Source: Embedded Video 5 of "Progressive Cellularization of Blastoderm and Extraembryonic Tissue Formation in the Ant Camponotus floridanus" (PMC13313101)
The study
The authors inject LifeAct-mCherry protein into syncytial embryos of the carpenter ant Camponotus floridanus and film blastoderm formation and the extraembryonic tissues (amnion, serosa, trophocytes) by confocal microscopy.

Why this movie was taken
To follow the trophocytes in a live embryo. Single panel, labelled "dorsal view"; anterior should be left, as in the paper's figures. Grey is LifeAct-mCherry, reporting F-actin, mainly at cell cortices. Magenta is the same signal, manually pseudocoloured; in the paper's figures magenta means trophocytes. By the paper's description, bacteriocytes occupy the posterior, and the amnion starts as a dorsal granular region with weak cell outlines. No genetic or drug treatment is described. Stacks of 30-40 planes, 2 µm apart, were taken every 10 min at about 20°C. The clock runs from 30:40 to 49:40, consistent with hours:minutes; its zero is not stated. No scale bar.

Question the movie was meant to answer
How do the magenta cells behave over time, in position, shape and relation to neighbouring tissues?

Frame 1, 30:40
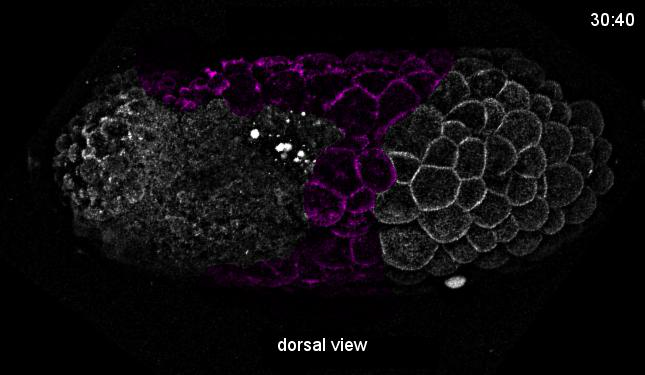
This is a carpenter ant embryo after its surface has formed cells, seen from the dorsal side. LifeAct-mCherry binds F-actin, so it mainly outlines the actomyosin cortex beneath each membrane. The posterior is packed with large, domed bacteriocytes, which in Camponotus are known to house the Blochmannia symbiont. The trophocytes were marked by hand by the authors, not by a gene reporter. Their name implies a nourishing role, which this movie cannot test. It can test whether they hold their place, change shape or move as the amnion and the other neighbouring tissues develop.

At present the trophocytes form a collar against the bacteriocytes. A bridge a few cells wide crosses the dorsal midline, and arms run forward along both flanks, farther on one side than the other. The bridge cells are rounded and unequal in size, with distinct cortices, so they are separate cells and not yet a flat sheet. The arms partly frame a granular dorsal field with almost no cell outlines, which matches the early amnion; its cells are probably thin or have weak cortical actin. At the anterior end, smaller rounded cells form a cap. It is probably the early serosa, the extraembryonic sheet that in other insects flattens and spreads over the embryo (PMC6231767), because the paper's ventral-view movie marks a similar anterior cap as a tissue of its own; the signal here cannot prove it. One frame cannot show whether the collar is advancing, retreating or stationary.

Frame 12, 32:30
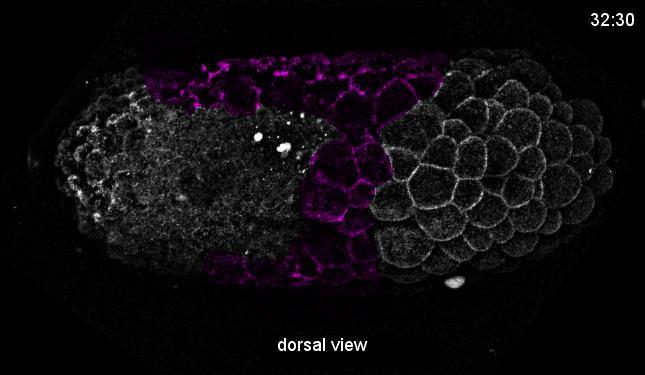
The trophocytes mostly hold their ground over these nearly two hours. The bridge keeps its few large, rounded cells and its contact with the bacteriocytes, with only small changes in how the cells pack. Most bacteriocytes can be matched one to one, and no division or neighbour exchange stands out, so the posterior half behaves as a stable, cohesive packing. On the flank with the shorter arm, trophocyte outlines become clearer; those cells may have rounded up or shifted slightly dorsally, but a change in imaged depth or in the hand-drawn colouring could look the same.

The anterior cap is less settled. Its rounded cells change outline repeatedly, and single rings sharpen or dissolve into granular texture between frames, as cells remodelling their cortical actin or shifting slightly in depth would do. The rear limit of the cap's cell outlines hardly moves, so neither the cap nor the amnion shows directed spreading yet.

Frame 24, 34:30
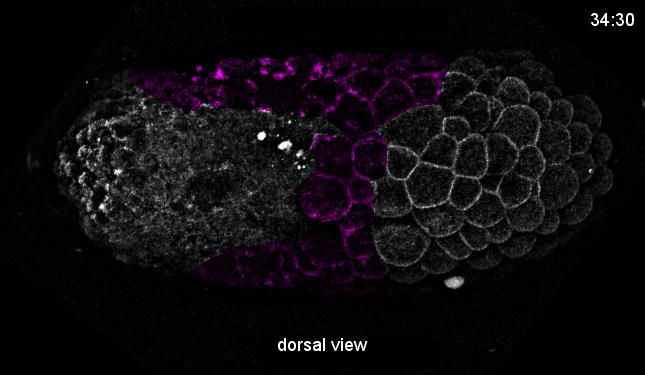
The trophocyte collar holds its position but loosens internally. The bridge stays against an essentially unchanged bacteriocyte packing, so there is still no net migration across the midline. Its largest cell gradually turns from angular to nearly circular, and a darker recess now separates part of it from the shorter arm. Rounding suggests that cortical tension has risen relative to adhesion, although a cell bulging up through the imaged plane would look similar. The longer arm's marked tip reaches slightly farther forward, a shift small enough to reflect the manual colouring.

At the anterior end, ring-shaped cell outlines now appear slightly farther back, by about a fifth of a large bacteriocyte's diameter, in surface that had looked granular. The cap may be starting to extend tailward, or cap cells there may be rising or strengthening their cortical actin; amnion spreading forward over the cap would do the opposite. Within the granular field, a persistent dark oval and faint lines appear, perhaps an underlying cell or weak amnion cell borders.

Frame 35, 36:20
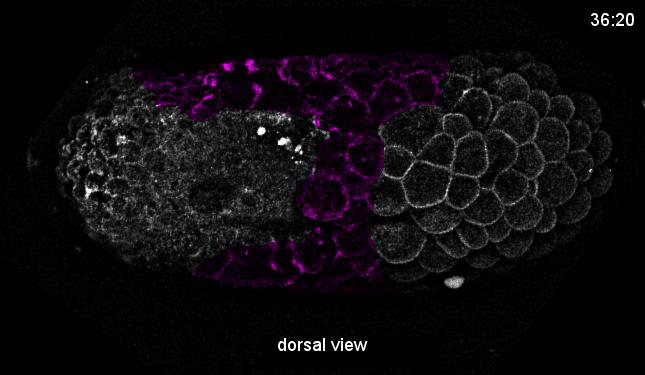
The trophocytes are now most active along the flanks, while the bridge stays anchored against an almost unchanged bacteriocyte packing. In the longer arm, cells that were partly a blur of bright actin patches gain clearer, rounded outlines. Near its front, a small lobe appears about halfway through the interval and persists, bulging into the granular field. The shorter arm's cortices also brighten. Local rounding with stronger cortical actin would explain this, as would cells rising into the imaged planes; the lobe could also partly reflect hand colouring. The bridge's largest cell stays round and its recess does not clearly widen, so the loosening I described has not progressed to separation.

Actin fluctuates but tends to strengthen along the granular field's border with the longer arm, perhaps marking an amnion edge under tension. The outlined cap cells again reach slightly farther back than before, which fits a slow tailward extension of the cap.

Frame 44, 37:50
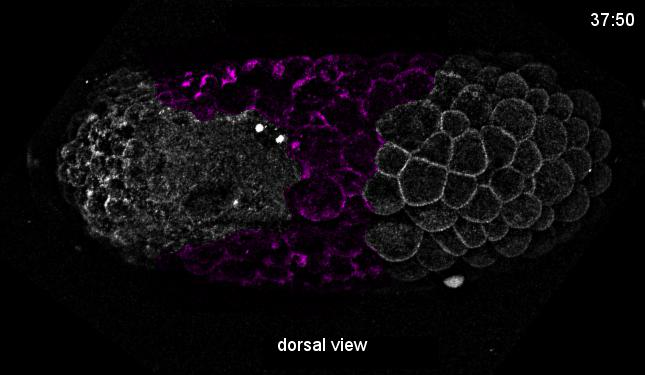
The trophocyte bridge and the bacteriocytes behind it shift slightly toward the head together, by a small fraction of a large cell's diameter. The big round bridge cell and the front bacteriocytes move almost equally, and bacteriocytes well back in the pack follow at about two thirds of that distance, so the whole posterior surface is sliding. Contacts persist, which looks like passive movement of a cohesive pack, not trophocytes crawling on their own; what drives it is not visible.

The collar seems to gain much more ground, but mostly through hand colouring. The shorter arm's marked front advances and the granular field loses its rear corner in single steps, and nearly stationary bright particles at that corner are simply reassigned to trophocytes. The longer arm's marked tip ends farther back, so its earlier advance is not supported.

The dark recess beside the bridge cell now reaches forward as a narrow lengthwise crease between the shorter arm and the dorsal surface. Inside the longer arm, actin-rich patches keep changing near its front, while rounded outlines become clearer beside the bridge, suggesting continued local cortical remodelling. Cap cells are now distinct well behind the anterior rim, supporting a slow tailward extension of the cap.

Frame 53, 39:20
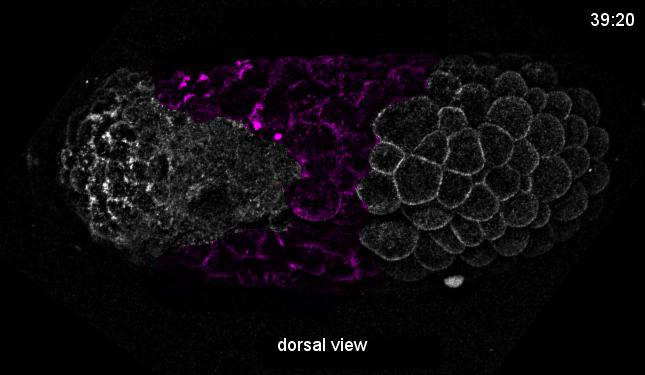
The trophocytes and bacteriocytes keep edging toward the head together. The bacteriocytes keep their neighbours; those well back in the pack move about four fifths as far as those at the front, and the big round bridge cell moves no farther than they do. This still fits a cohesive surface sliding as a unit better than trophocyte crawling.

Trophocyte shape is changing. Beside the bridge, the longer arm's round outlines give way to more angular, weaker ones, and the shorter arm shows longer, straighter cell edges. The cells may be packing or flattening against each other, though a shift in imaged depth could look similar. The rounding I described earlier therefore looks reversible.

The granular field narrows to a blunter rear end on the longer arm's side. Some of this is recolouring, since the two bright particles simply change label, but a trophocyte outline then brightens beside one, suggesting a real boundary change there. In the anterior cap, cortical actin strengthens into a clear cell network whose rear limit lies slightly farther back again.

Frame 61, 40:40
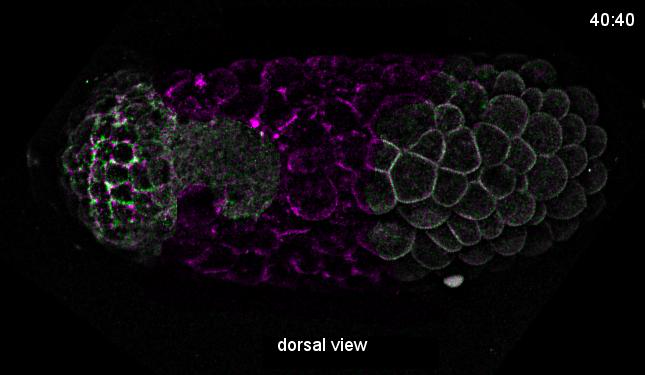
The granular, presumed amnion field seems to be losing ground to the trophocytes on the shorter arm's side. The persistent dark oval I thought might be an underlying cell is now assigned to the trophocytes. It is first an island, then joins the shorter arm when the granular strip between them is reassigned in one step between 40:10 and 40:30. The oval itself has hardly shifted while its front rim gains actin, so a trophocyte is probably being uncovered or is rising in place, not crawling in from the arm. Just behind it, beside the large bridge cell, another rounded outline emerges from the granular strip. Amnion thinning or retraction and trophocytes rising could both explain this, but the sudden jump and the field's smooth, rounded rear edge partly reflect hand colouring.

Trophocytes also regain clearer, rounder outlines in the longer arm and beside the large round bridge cell, supporting reversible cortical remodelling. Bacteriocytes keep their neighbours and the pack edges slightly headward; relabelled front edges are not trophocyte invasion.

Cap cells now form a sharp polygonal actin network. The mixed-colour speckle starts abruptly in several tissues, so it is probably image processing, not a second marker.

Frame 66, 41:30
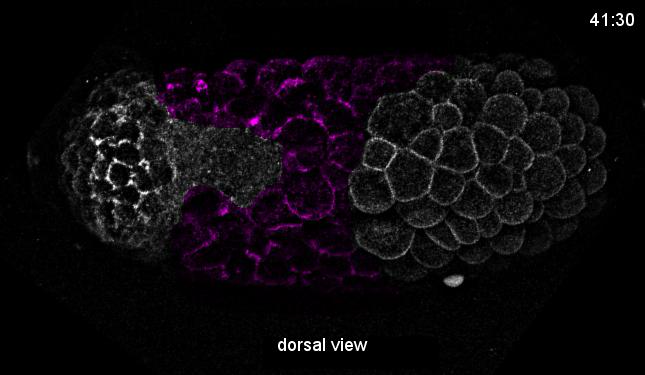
The trophocyte bridge and the bacteriocytes keep sliding headward in step. The large round bridge cell and the front bacteriocytes advance by about the same small distance, so no squeeze between them is evident, and bacteriocytes farther back follow. This again suggests a cohesive posterior surface moving as a unit.

Next to that bridge cell, a trophocyte on the longer arm's side gradually gains a clear circular outline, and curved cell borders also sharpen beside the field's rear edge in the shorter arm. Cortical rounding fits, as does bulging up into the imaged planes.

The granular field's rounded rear becomes an angular wedge in one step at 41:00, when the speckle vanishes and the bacteriocyte fronts lose their trophocyte label, so much of that border reflects hand colouring. The curved outlines sharpening on the shorter arm's side still support a real loss of granular surface there.

Cap cells keep remodelling: the regular actin network breaks into shifting rings and bright patches at cell contacts.

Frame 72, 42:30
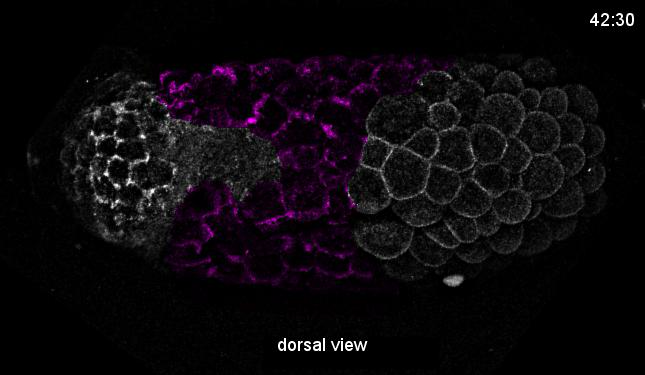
The trophocytes keep changing shape while their bridge is carried headward with the bacteriocytes, by about a tenth of a large cell's diameter. The ring-shaped outline I described beside the large bridge cell becomes more angular, and by 42:30 the bridge cell itself looks straighter-sided. Its change is clearest only at the end, so it may not last. Neighbours pressing together as rounding relaxes would explain both, as would a shift in imaged depth. Contact with the bacteriocytes persists, without neighbour exchange.

On the shorter arm's side, two rounded trophocytes now flank a narrower tongue of the granular, presumed amnion field. Cortical outlines sharpen along these lobes, so bulging or newly uncovered trophocytes probably contribute to the indentation, although the exact border is still hand-drawn. At the longer arm's front, actin patches rearrange into curled strands. A bright straight actin edge now follows the lengthwise crease in front of the bridge cell.

Cap-cell actin returns from scattered rings to a more continuous network, so its earlier breakup was reversible. The cap's rear boundary hardly moves in this hour.

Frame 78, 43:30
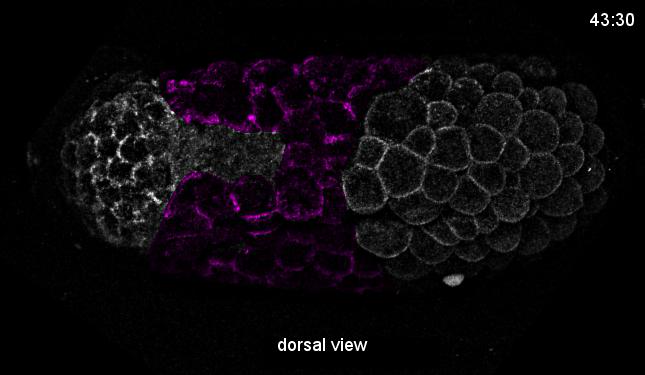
The trophocytes of the shorter arm crowd further into the granular, presumed amnion field, leaving it a narrower strip along the dorsal midline. The tongue between the two rounded trophocytes lasts until 43:00 and is gone at 43:10. The abrupt change partly reflects redrawing, but the rear trophocyte then keeps a curved actin outline there, which sharpens by 43:30. This supports real bulging or uncovering of that cell. The field's rear end does not retreat, and its squared corner appears in one step, so it is probably hand-drawn. Two parallel actin lines now line the lengthwise crease beside that trophocyte, as the facing edges of cells on its two sides would.

Cap cells become visible on the shorter arm's flank where the surface had been granular, bringing the cap and trophocytes into direct apposition. Thinning or withdrawing amnion would fit, as would the cap extending tailward or its cells rising.

The large bridge cell and the bacteriocytes again edge headward together, those farther back moving about two thirds as far as the front. The bridge cell rounds near 43:00 and squares off again, so its shape fluctuates.

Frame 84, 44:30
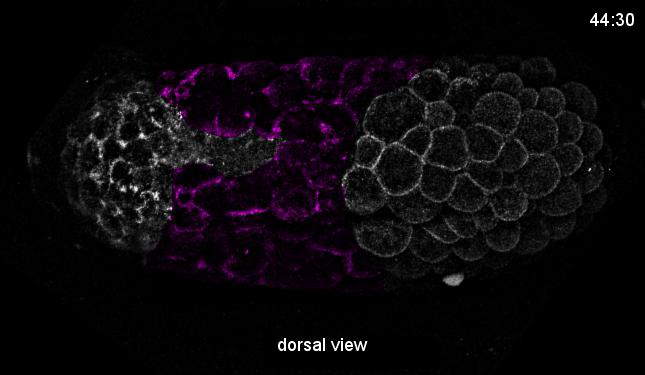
The trophocytes of the shorter arm remodel most. Its front cell starts as a smooth dome bulging into the granular, presumed amnion field. From 43:50 the dome narrows, and by 44:20 its outline has given way to small rings and oblique actin strands. Cortical folding or constriction would do this, as would the cell sinking so that different planes show. Cap cells and granular surface take over part of its former front edge, so the border there shifts rearward.

On the longer arm's side, the field's edge becomes scalloped from 44:10, and by 44:30 a broad actin-lined curve bows into it. Trophocytes probably bulge inward there, narrowing the field. A bright particle that had lain beside the field now sits within a trophocyte's rounded outline, so that cell has engulfed it, or lies around or above it.

The rear trophocyte beside the field is reassigned to granular surface at 43:40 and back at 44:00, which weakens my claim that its bulging or uncovering was established.

Cap-cell actin breaks into patches again. Bacteriocytes keep their neighbours and continue headward at about the same slow pace, the bridge cell with them.

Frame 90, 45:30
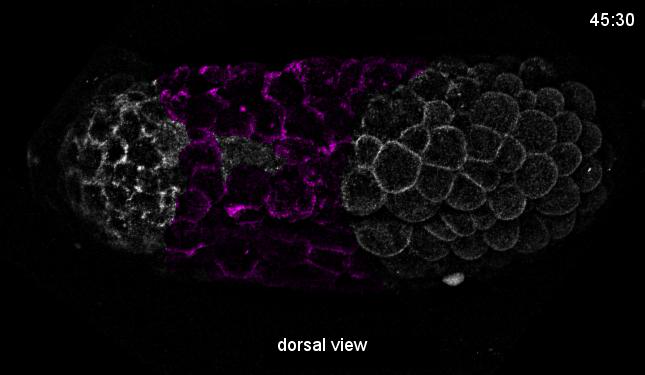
The trophocytes now close in front of the granular, presumed amnion field, cutting it off from the cap as a small island. The link switches label in one step between 45:10 and 45:20, but curved actin outlines had already sharpened there at 45:00-45:10, and a rounded cell remains visible afterwards. Trophocytes were therefore probably bulging up or being uncovered there. Convergence of the two arms is also possible, though no cell can be followed crossing the gap.

On the longer arm's side, the broad curve I described as an inward bulge gives way by 44:50 to cusps, each continuous with an actin-rich border running outward. It was probably a transient view of several trophocytes. In the shorter arm, the straight actin band along the lengthwise crease shortens and thickens after 45:10, with a thinner line still parallel to it. The band is a cell edge facing the crease, so the edge may be contracting, or the crease may be deepening and tilting it out of the imaged planes.

The front bacteriocyte beside the longer arm gradually loses its crisp cortical ring, perhaps by sinking or losing cortical actin. Most others keep their neighbours as the pack continues slowly headward.

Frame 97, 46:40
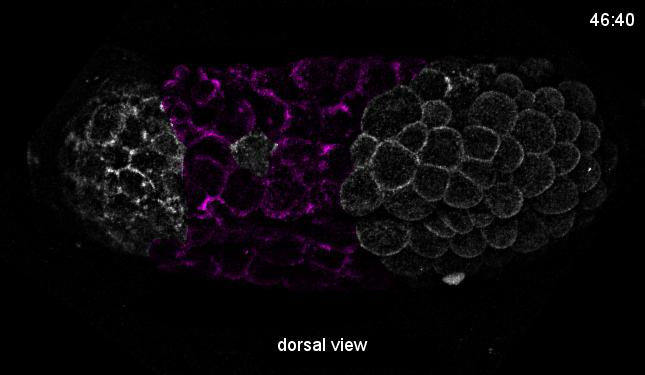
The trophocytes round up and pack around the granular, presumed amnion island, turning it from an elongated strip into a compact patch. Its front end withdraws mainly between 46:00 and 46:20, while the patch broadens toward the shorter arm, so this is at first more reshaping than loss. By 46:40 it is smaller and five-cornered, fitted between convex trophocytes, with bright actin at corners where cell borders meet. Doming cells closing over a thin layer, or that layer contracting, would fit; the exact edge remains hand-drawn, as the strand briefly reconnecting it toward the cap at 46:00 suggests.

The straight actin band in the shorter arm gives way to a bright branched junction between rounded cells, beside the lengthwise crease. A contracting contact would explain it, though tilting through the imaged planes remains possible.

The front bacteriocyte beside the longer arm regains its cortical ring, so its earlier fading was reversible. Other bacteriocytes on that flank instead gain bright, patchy cortical actin. The bridge cell and the front bacteriocytes advance by less than a tenth of a cell's diameter, so posterior pushing alone is unlikely to explain the island's change.

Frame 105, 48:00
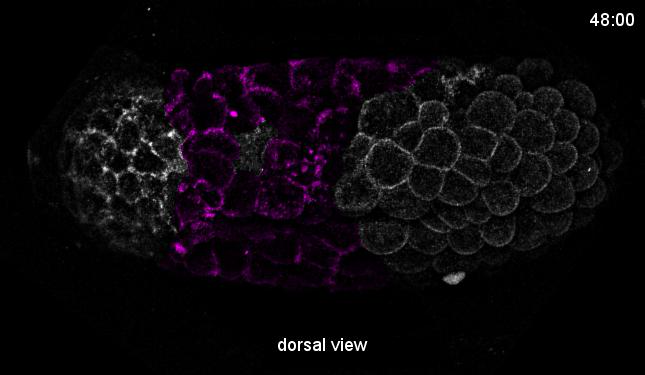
The trophocytes keep enclosing the granular, presumed amnion island without closing over it. The island stays in place and its area rises and falls, with peaks at 47:00 and 47:30 and abrupt border changes that probably include redrawing. By 48:00 its sides curve inward against convex trophocytes, which fits neighbours pressing on a thin, compliant layer but not steady loss.

The branched actin junction in the shorter arm opens through an arch into a small ring by 47:50. This weakens my contracting-contact reading: a small cell emerging there, or a tilted fold, now fits better. Behind the island, elongated actin patches give way to clustered round puncta; blebbing, internalised actin or cell fragmentation are possible. In the longer arm, the spot that brightens after 46:50 is the old bright particle from beside the granular field, now within a trophocyte's outline, so it is not newly formed; uptake by that cell is possible.

Cap-cell actin reforms a continuous polygonal network. The whole bacteriocyte pack keeps edging headward, front cells somewhat more than those farther back, and faint extra domes have come into view at the posterior rim, so cells are probably being drawn round from behind the pole.

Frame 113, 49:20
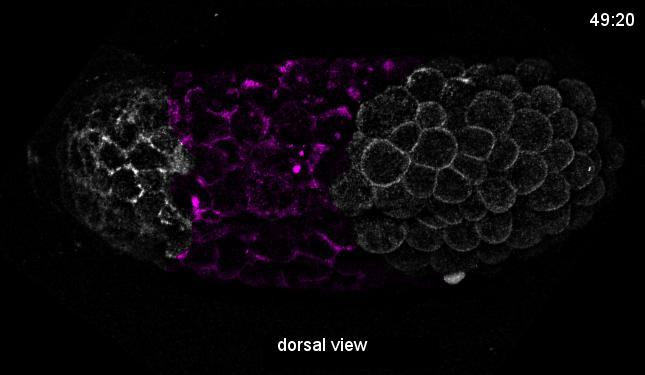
The trophocytes now close over the granular, presumed amnion island, so enclosure without closure no longer holds. The island first stretches into a forked strip between domed cells at 48:30, then thins, shrinks to a wedge by 48:50 and a sliver by 49:10, and is gone at 49:20. The exact edge is hand-drawn, but trophocyte outlines also come together there, supporting real closure at the surface. Trophocytes could be bulging together over the layer, or it could be contracting or sinking; its cells may persist beneath.

In the shorter arm, the small actin ring collapses into a short, intense bar beside the cap. This favours a constricting cell or fold over the emerging cell I suggested. Behind the former island, the puncta dwindle to two bright foci, by merging or partial clearance.

Cap-cell actin coarsens into fewer, brighter contacts. The front bacteriocytes edge headward again, keeping their neighbours, too little to explain the closure alone.

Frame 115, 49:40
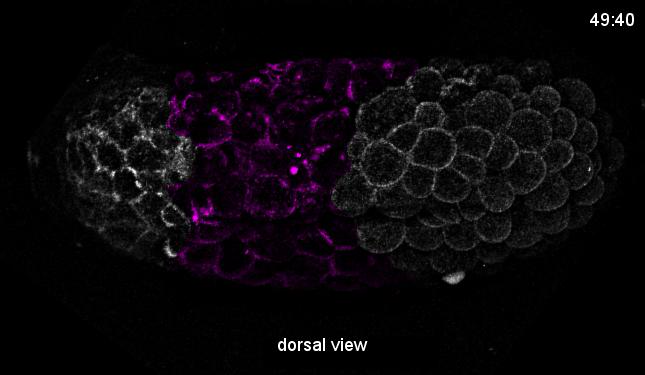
The trophocytes stay joined across the dorsal midline, so the closure over the granular, presumed amnion island has held for 20 minutes. Where the island lay, individual cortices become easier to follow. The trophocyte that regains a squarish outline is the large bridge cell, which can be followed back through the movie; one beside the bacteriocytes in the longer arm gains a curved border. Renewed cortical rounding would fit, as would cells rising into the imaged planes. The amnion cells' fate underneath remains hidden.

The intense actin bar beside the cap does not keep shrinking: it breaks into a tangle at 49:30, then into short strands, which weakens my steady-constriction reading. The two bright foci persist, with no clear further merging or clearance.

Cap-cell contacts also remodel, with a distinct ring forming by the shorter arm. The bacteriocytes barely move in these 20 minutes. Overall, the bridge cell has travelled headward by nearly its own diameter, in step with the bacteriocytes behind it. So trophocytes keep their posterior contact, are carried forward with it, reshape and come to cover the dorsal surface; independent crawling of single cells is not shown.

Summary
The blastoderm-stage ant embryo's dorsal surface is shared by domed posterior bacteriocytes, trophocytes, a granular, presumed amnion field and an anterior cap, probably the serosa. LifeAct shows their cortical actin, whose tension and adhesion probably set cell shape and packing. At 30:40 the trophocytes form a collar, with a narrow dorsal bridge and two unequal arms framing the granular field. Until about 36:20 they mostly hold position while individual cells round and square off reversibly. The shorter arm then occupies more dorsal surface, partly because trophocytes appear in place beneath thinning granular surface, and the field narrows. At 45:30 trophocytes close in front of it, leaving an island; this becomes compact by 46:40, fluctuates, then thins from 48:30 and is gone at 49:20. The closure holds to 49:40. Meanwhile the bacteriocyte pack slides headward throughout: its front moves about one large cell's diameter, most cells farther back about three quarters of that, and extra cells come into view at the posterior rim by 48:00. The cap's outlined rear edge moves tailward by about as much, mostly by 42:00, so the trophocytes become a broad band between two approaching neighbours.

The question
Largely, for position and shape. The trophocyte territory changes from an arm-bearing collar into a continuous dorsal band (30:40, 42:30, 45:30, 49:40). It keeps contact with the bacteriocytes throughout, and meets the cap by the end. The large bridge cell can be followed for the whole movie; it moves headward by nearly its own diameter, in step with the bacteriocytes, and alternates between rounded and angular. At the shorter arm's front, a dark oval stays in place for hours before gaining a trophocyte outline (34:30-42:30), which favours uncovering or rising over crawling there. The movie cannot say whether the amnion contracts, sinks or thins, or what drives the sliding. Most other trophocytes cannot be followed individually, several border changes are single-step relabelling, and this is one embryo.

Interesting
1. The posterior surface slides headward as a cohesive sheet, faster near the midline than on the shorter arm's flank. A lengthwise crease lies between the two and extends forward with time. The sheet may be pushed, pulled or released; the movement is clear, its cause is not. Laser-cutting the bacteriocyte-trophocyte border and measuring recoil would test this.

2. Cap-cell actin alternates between polygonal networks (42:30) and patches, and cell spacing grows by about 40% between 41:30 and 49:20. With its tailward edge, this fits a serosa flattening and spreading, as in a fly whose serosa cells enlarge while the sheet spreads (PMC6231767). I am fairly sure of the remodelling and enlargement, less sure of the identity. A serosa marker and faster membrane imaging would help.

3. A bright particle beside the granular field at 30:40 can be followed until about 48:40, by when it lies within a trophocyte's outline; other compact foci appear behind the island after 46:50. Trophocytes may be taking up debris, or merely lying around it. The particle's persistence is clear, uptake is a guess. DNA, membrane and cell-death stains with optical sections would distinguish these, and show whether amnion cells persist underneath.

